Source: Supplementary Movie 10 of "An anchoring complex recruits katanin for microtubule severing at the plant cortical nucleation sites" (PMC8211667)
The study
The authors ask what two conserved proteins, Msd1 and Wdr8, do in cells of the plant Arabidopsis thaliana, which have no centrosomes. In these cells new microtubules mostly start from γ-tubulin ring complexes (γTuRCs) sitting on existing microtubules just under the cell surface (the cortex). They film fluorescently tagged proteins in wild-type and mutant plants.

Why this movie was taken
To follow γTuRCs at the cortex of interphase cotyledon pavement cells with and without Msd1. The marker is MZT1-GFP, a component of the γTuRC, shown in greyscale; microtubules are not shown. Two panels: wild type (WT) on top, the msd1a msd1b double mutant, lacking both Msd1 genes, below. Time-lapse confocal microscopy; the printed clock runs from 0 to 280 s over 141 frames, so about 2 s per frame. Each panel has a scale bar, but its length is not given in the text available.

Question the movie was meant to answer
How do MZT1-GFP particles at the cell cortex behave over time in wild-type and msd1a msd1b cells, and is there any difference between the two?

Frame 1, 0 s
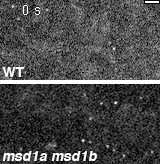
Pavement cells have no centrosome, so they build their cortical microtubule array from γTuRCs scattered beneath the plasma membrane. MZT1, a small protein that binds the GCP subunits of the ring, marks these complexes. In other work on Arabidopsis, γTuRCs are recruited from the cytoplasm, largely through augmin, onto the sides of existing microtubules. Some leave within seconds; others nucleate a daughter and stay longer, often until katanin severs it near its minus end and the complex is released. A spot's lifetime therefore reports how long a complex is held at the cortex. In yeast and animal cells, Msd1 and Wdr8 help anchor minus ends at spindle poles or centrosomes, so removing Msd1 tests whether it influences γTuRC retention or turnover here.

At 0 s, both genotypes already hold discrete MZT1-GFP particles at the cortex, so Msd1 is not essential for γTuRC recruitment. The wild-type cell has only a handful of clear spots over a strong diffuse haze, probably unbound cytoplasmic MZT1 plus noise. The mutant shows about a dozen, several of them bright, on a darker background. That could reflect longer retention or more recruitment, but also cell-to-cell variation, focal plane, expression or display contrast. A single frame cannot show dwell time, and without a microtubule marker, it cannot show which complexes are nucleating.

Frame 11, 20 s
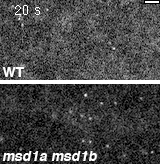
Both cells are holding most of their γTuRCs in place at the cortex. In wild type, the paired particles and the isolated one near the clock keep their positions for 20 s, and in the mutant most of the initial dozen do the same. Free complexes would diffuse away within a frame, so these are probably bound to cortical microtubules, and this binding does not require Msd1.

Against this stable set there is slow exchange. The wild-type cell gains a particle beside an existing one in the last few seconds, probably fresh recruitment, though it needs to persist to be convincing. In the mutant, one particle becomes much brighter, a faint new one appears beside a persistent neighbour, and one of the lower particles is lost after about 14 s. Brightness flickers between frames, so dimming alone is not release. Diffuse patches in the mutant shift within seconds, probably streaming cytoplasm beneath the cortex.

Twenty seconds is too short to separate the genotypes by dwell time.

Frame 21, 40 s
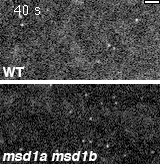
The wild-type cell is now adding γTuRCs and keeping them, while the mutant mostly holds those it had. In wild type, the complex gained beside its neighbour just before 20 s is still there at 40 s, so that recruitment was real. Two more dock and stay: one bright at 24 s flickers but remains at its site, and one that appears near 28 s is strongest at about 36 s and still bound at 40 s. A bright newcomer at 38–40 s is untested. The original pair and the complex by the clock also stay, so within 40 s the wild-type set has grown from about five to eight or nine with no clear release. Particles often dim for a frame or two and come back at the same site, so one weak frame does not mean that a complex has left.

The mutant loses its faint recent arrival by 24 s and keeps nearly all the others, though one weak complex near its lower right is fading. One gained at the upper edge persists from about 22 s, and another begins to show from about 36 s next to a long-held complex. Complexes therefore still dock without Msd1. In other Arabidopsis work, about three quarters of complexes that reach a microtubule leave without nucleating (PMC12425394), so arrivals in either cell need not be nucleating. It is too early to compare retention.

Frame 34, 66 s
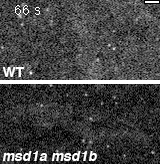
The wild-type cell has now recruited enough γTuRCs to roughly match the mutant's number, from about five at the start to around ten. The bright 40 s newcomer dims by 44 s but stays at its site, and another docks above the original pair at about 46 s and is still there at 66 s. The complex below the pair, gained near 28 s, also remains, as does the flickering one first bright at 24 s. A new arrival is faint at 62 s and bright by 66 s. The first clear release from the original wild-type set comes at 64 s, when the complex just left of the clock disappears. Single-view flashes at 48 s and 58 s are either very short visits or noise. Nearly every wild-type particle dims at 52 s and then returns, more likely focus than release.

Without Msd1, eleven of the original complexes hold position throughout, and so do the upper-edge recruit and the one gained near 36 s. One weak original is lost by about 50 s, one complex visits from about 50 to 60 s, and a newcomer at 66 s is untested.

Both genotypes therefore recruit complexes and hold them for tens of seconds, presumably on microtubules. What differs so far is that wild type is exchanging and adding members, while the mutant set is mostly the one it began with. Since those mutant complexes predate the movie and have not left, their lifetimes remain unknown.

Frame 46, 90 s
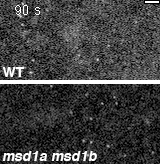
The wild-type cell now releases a γTuRC it had held from the start while recruiting replacements. Both members of the original pair were bound at 84 s, but one is gone from 86 s while its partner and the complex below remain, so a focus change is unlikely. It had been held for at least 84 s, which would fit release after nucleation, perhaps following katanin severing, though this is a guess without a microtubule marker. The complex first bright at 24 s also leaves, after 66 s, a stay of about 45 s. The one above the pair dims by 82 s but does not clearly leave. Two arrivals look real: one near the complex that docked at 62 s in the lower left, from 84–86 s, and another in the lower centre, which appears at about 66 s and holds through 90 s.

Without Msd1, the newcomer seen at 66 s leaves after 72 s, a visit of only about 8 s. A complex nearby flickers between 74 and 90 s, but it has occupied that site since the start, so it is retained rather than newly docked. All eleven original complexes still bound at 66 s remain at 90 s, together with the two recruits from before 40 s. Wild type has by now lost two of its five originals and the mutant two of about thirteen, so slower release without Msd1 is hinted at, on very few events.

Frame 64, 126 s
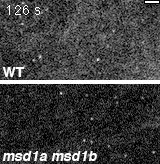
The wild-type cell keeps releasing and replacing γTuRCs, and the mutant now shows that release can still follow a long stay without Msd1. In wild type, the lower of the two lower-left complexes, the one that docked at 62 s, is last seen at 98 s, a stay of about 36 s. The recruit first seen at 40 s goes by about 112 s, after some 70 s. Their neighbours remain, which argues against a focus change, and the complex in the lower centre gained near 28 s has now been held for almost 100 s. The remaining member of the original pair stays bright to 124 s and is fainter at 126 s. Arrivals continue: a complex appears briefly beside the one above the pair at about 114–118 s, a faint one is present from about 120 s, and a bright one at 126 s in the lower left is untested.

The mutant complex at the upper edge, gained near 22 s, is present at 102 s and gone from 106 s, a dwell of about 80 s and the first mutant stay bracketed at both ends. A bright complex docks a short way off at 106 s and persists to 126 s, probably a separate recruitment. Two weaker long-held complexes flicker through this interval but keep returning at their sites, so none of the eleven remaining originals is lost.

Complexes that arrive during filming stay for comparable times in the two cells so far. The difference is in the original set, which the mutant is giving up more slowly.

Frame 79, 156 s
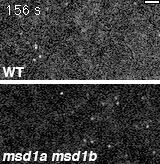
The wild-type cell is now replacing its γTuRCs quickly, losing established complexes while several new ones dock close together. The surviving member of the original pair is gone by 128 s, having been bound since the movie began. The lower-central complex gained near 28 s is last seen at 134 s and gone at 136 s, a stay of about 105 s. The complex above that pair is bright at 140 s, faint at 146 s and visible again by 150–156 s, so it has not clearly left. The long-resident complex beside the left edge weakens at 156 s. The two lower-left neighbours dim at 140 s but recover, so they remain bound.

Just above them, MZT1-GFP appears at 136 s and is split between two nearby positions by 140 s. One of these becomes a steady complex, while a bright close doublet forms slightly lower by 150 s. Another complex settles above this group from about 140 s. This could be successive docking, perhaps on one microtubule or neighbouring ones, or a complex that moves part of the way; these views cannot separate them. A further recruit holds near the upper right from about 136 s.

Without Msd1, all eleven remaining original complexes stay bound, as does the 106 s arrival, now held for about 50 s. One complex visits near the upper edge for about 10 s, from 134 to 144 s. The contrast in turnover is clearer here than before, although it rests on one cell of each genotype.

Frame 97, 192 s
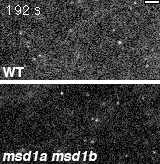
Both cells now release long-held γTuRCs, and wild type has let go of the last complexes it started with. In wild type, the complex beside the left edge, bound since about 20 s, and the original one to the right of the clock are both gone by 158 s; the remaining original, below the clock, fades out by about 170 s. The bright doublet becomes a single complex by 160 s and is gone by about 176 s. The steady complex next to it stays and gains a neighbour near 180 s. The two lower-left complexes remain throughout, bound for roughly 110 s and 65 s. A pair is recruited at the far right, its members appearing at about 162 and 168 s, and a bright newcomer builds up from about 182 s.

Without Msd1, a spot seen only at 156 s and one near the lower pair at 168–172 s are brief. A lower original complex is lost between 168 and 170 s, after at least 168 s. The upper member of a close pair, recruited near 36 s, is gone by 180 s, after about 140 s. Neighbours of these last two stay visible, which argues for release rather than focus drift. One complex docks beside the central original at 176 s and outshines it by 192 s, which fits docking on the same or an adjacent microtubule, although neither can be seen.

Release plainly occurs without Msd1. Even so, ten of about thirteen original mutant complexes remain at 192 s, against none of five in wild type.

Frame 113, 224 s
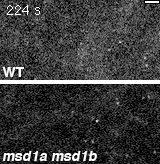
Each cell loses long-held γTuRCs in this interval, so release after a minute or more of binding occurs with or without Msd1. In wild type, several go within seconds of each other: the left member of the lower-left pair leaves at 194 s after about 110 s, a complex higher on that side by 196 s, and the lower-central one recruited at about 66 s by 196 s, after some 130 s. The right-hand member stays to 220 s, shifting slightly from its first position, and is then missing, a stay of about 95 s. The complex near the upper right leaves by about 212 s. New recruitment is slower, with one complex docking near the centre from about 196 s. The newcomer from 182 s fades at 208–214 s and returns at the same site, so it may have stayed bound or been replaced. The far-right pair persists through similar dimming.

Without Msd1, an original complex in the upper part of the cell disappears abruptly at 194 s, after at least 192 s at the cortex. The upper-edge arrival from 106 s is last clear at 218 s, a dwell of about 112 s. Both losses come while neighbours stay visible, which favours release. A complex docks at about 198 s beside an original one, making a far-right pair, and another visits at about 214–222 s near the site vacated by 180 s. Nine original mutant complexes remain. Complexes that arrive during filming have overlapping dwell times in the two genotypes; the mutant's difference is its persistent original set.

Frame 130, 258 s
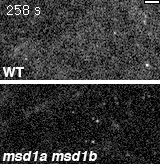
The wild-type cell gives up most of its remaining older γTuRCs, whereas the mutant keeps its established set. In wild type, the lower member of the far-right pair stays bound and becomes brighter, perhaps as more MZT1 or another complex gathers there, while its partner weakens and is gone by about 256 s, after some 90 s. The complex above the old pair site, seen on and off since 46 s, is last seen at 232 s. The bright 182 s recruit is last seen at 242 s, after about 60 s. On the left, the steady complex held since about 138 s is still visible at 246 s and gone soon after, a stay of about 110 s. A lower-left complex emerges at 236 s and holds to 258 s. It lies apart from the sites of the former lower-left pair, so it looks like a new docking and the earlier releases stand. One more complex docks to the right of centre by about 252 s. The upper-right spots at 258 s are untested.

Without Msd1, the lower pair, the central pair, the far-right pair and the other long-held complexes all remain, including nine original ones. In the central pair, the brighter member is the recruit from 176 s, now held for about 80 s, and the fainter is the original, held for at least 258 s. The brighter one dims at 236–240 s and recovers, so it was not released. Brief visits continue, including one at about 228–234 s and others at 246 s.

Longer retention without Msd1 is supported again. The wild-type haze is unlikely to explain it, because wild-type complexes disappear abruptly from well above background.

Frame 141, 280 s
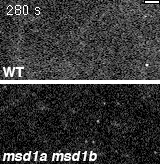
The wild-type cell continues to turn over its remaining γTuRCs, while the mutant ends with most of its starting set still bound. In wild type, the lower-left complex is last clear at its site at 258 s, a stay of about 22 s; a faint signal then appears a little to its left, brightest at 266 s, either a new docking or a short displacement. The complex to the right of centre holds through 276 s and is missing from 278 s, after about 25 s. The bright far-right complex stays, bound for nearly two minutes. The one near the centre docked at about 196 s persists faintly, and one in the upper right is clear from about 270 s.

Without Msd1, the original member of the central pair is last clear at 270 s and gone by 274 s, after at least 270 s. Its brighter neighbour, the recruit from 176 s, stays bound, as do the lower pair and six other original complexes, several of them weak. A complex returns to the site vacated at 180 s for parts of this interval and leaves by 272 s.

The movie ends favouring longer retention without Msd1, with eight of about thirteen original complexes still in place and none in wild type, though one cell of each genotype cannot establish it. In other work, Arabidopsis cells without katanin keep γTuRCs attached at nucleation sites (PMC10095862). One possible cause is therefore that Msd1 promotes katanin severing, freeing the γTuRC; testing this needs microtubule and katanin markers and dwell times from many cells.

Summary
Pavement cells lack centrosomes, so γTuRCs scattered at the cortex start their microtubules. In other Arabidopsis work, complexes dock on existing microtubules; many leave without nucleating (PMC12425394), and others nucleate and stay until katanin severs the daughter (PMC10095862). Here, both cells recruit, hold and release MZT1-GFP complexes throughout.

The wild-type cell starts with about five clear complexes, builds up to ten or more between about 60 and 160 s by recruitment, and replaces all its originals. These go one by one at about 64, 86, 128, 158 and 170 s. Roughly twenty complexes dock for at least several frames during filming, and most of those leave again, typically after about a minute (range about 15 s to 3 minutes). A bright far-right complex, present from about 168 s, remains at 280 s.

The mutant starts with about thirteen. It loses originals at about 16, 50, 170, 194 and 272 s, but eight others are present at both 0 s and 280 s. Its five longer-lasting recruits dock near 22, 36, 106, 176 and 198 s. The first three leave after about 80, 140 and 110 s, and the last two remain; a few further visits last only about 10 s.

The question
Yes, these two cells differ. In both, particles appear, hold their place and disappear abruptly, so neither recruitment nor release strictly requires Msd1. The difference is in retention and exchange: all thirteen wild-type complexes followed in the first 100 s are gone by 280 s, whereas eight of about thirteen mutant originals remain. Wild type also takes in more new complexes. The frames at 0, 66, 126, 192 and 280 s show this best, and it favours slower γTuRC release without Msd1.

Bleaching is unlikely to explain it, because most mutant residents keep well over half their brightness and wild-type complexes vanish in a frame or two while others beside them stay. Haze is also unlikely, since a particle as faint as the weakest mutant residents would usually be detectable in the wild-type panel over several frames.

It is still not conclusive. There is one cell of each genotype, the mutant complexes that docked during filming stayed for times that overlap with wild type, and no microtubule marker shows whether retained complexes are nucleating or whether severing is impaired.

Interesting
1. Mutant sites occupied at both ends of the movie could hold one γTuRC for over 280 s, or be hotspots where MZT1 or whole complexes exchange. Their nearly continuous signal at a fixed site favours one retained complex, with moderate confidence. Bleaching single spots, or longer filming with a γ-tubulin or GCP marker and labelled microtubules, would separate these.

2. Complexes often dock beside a resident: wild type near 20 s and as a cluster at 126–150 s, mutant at 176 and 198 s. This could mean repeated recruitment along one microtubule, perhaps through augmin, or chance. Confidence is low to moderate; spacing should be compared with randomised positions, with microtubules and augmin labelled.

3. The two cells hold similar numbers of complexes in mid-movie, yet wild type exchanges them much faster. If real, Msd1 might speed the return of γTuRCs to the unbound pool, which would also fit the stronger wild-type diffuse signal. Confidence is low, because expression, focus or display contrast could explain the haze, and wild-type numbers fall again late on. Matched imaging of many cells, MZT1-GFP immunoblots, and rescue with Msd1 would test it.

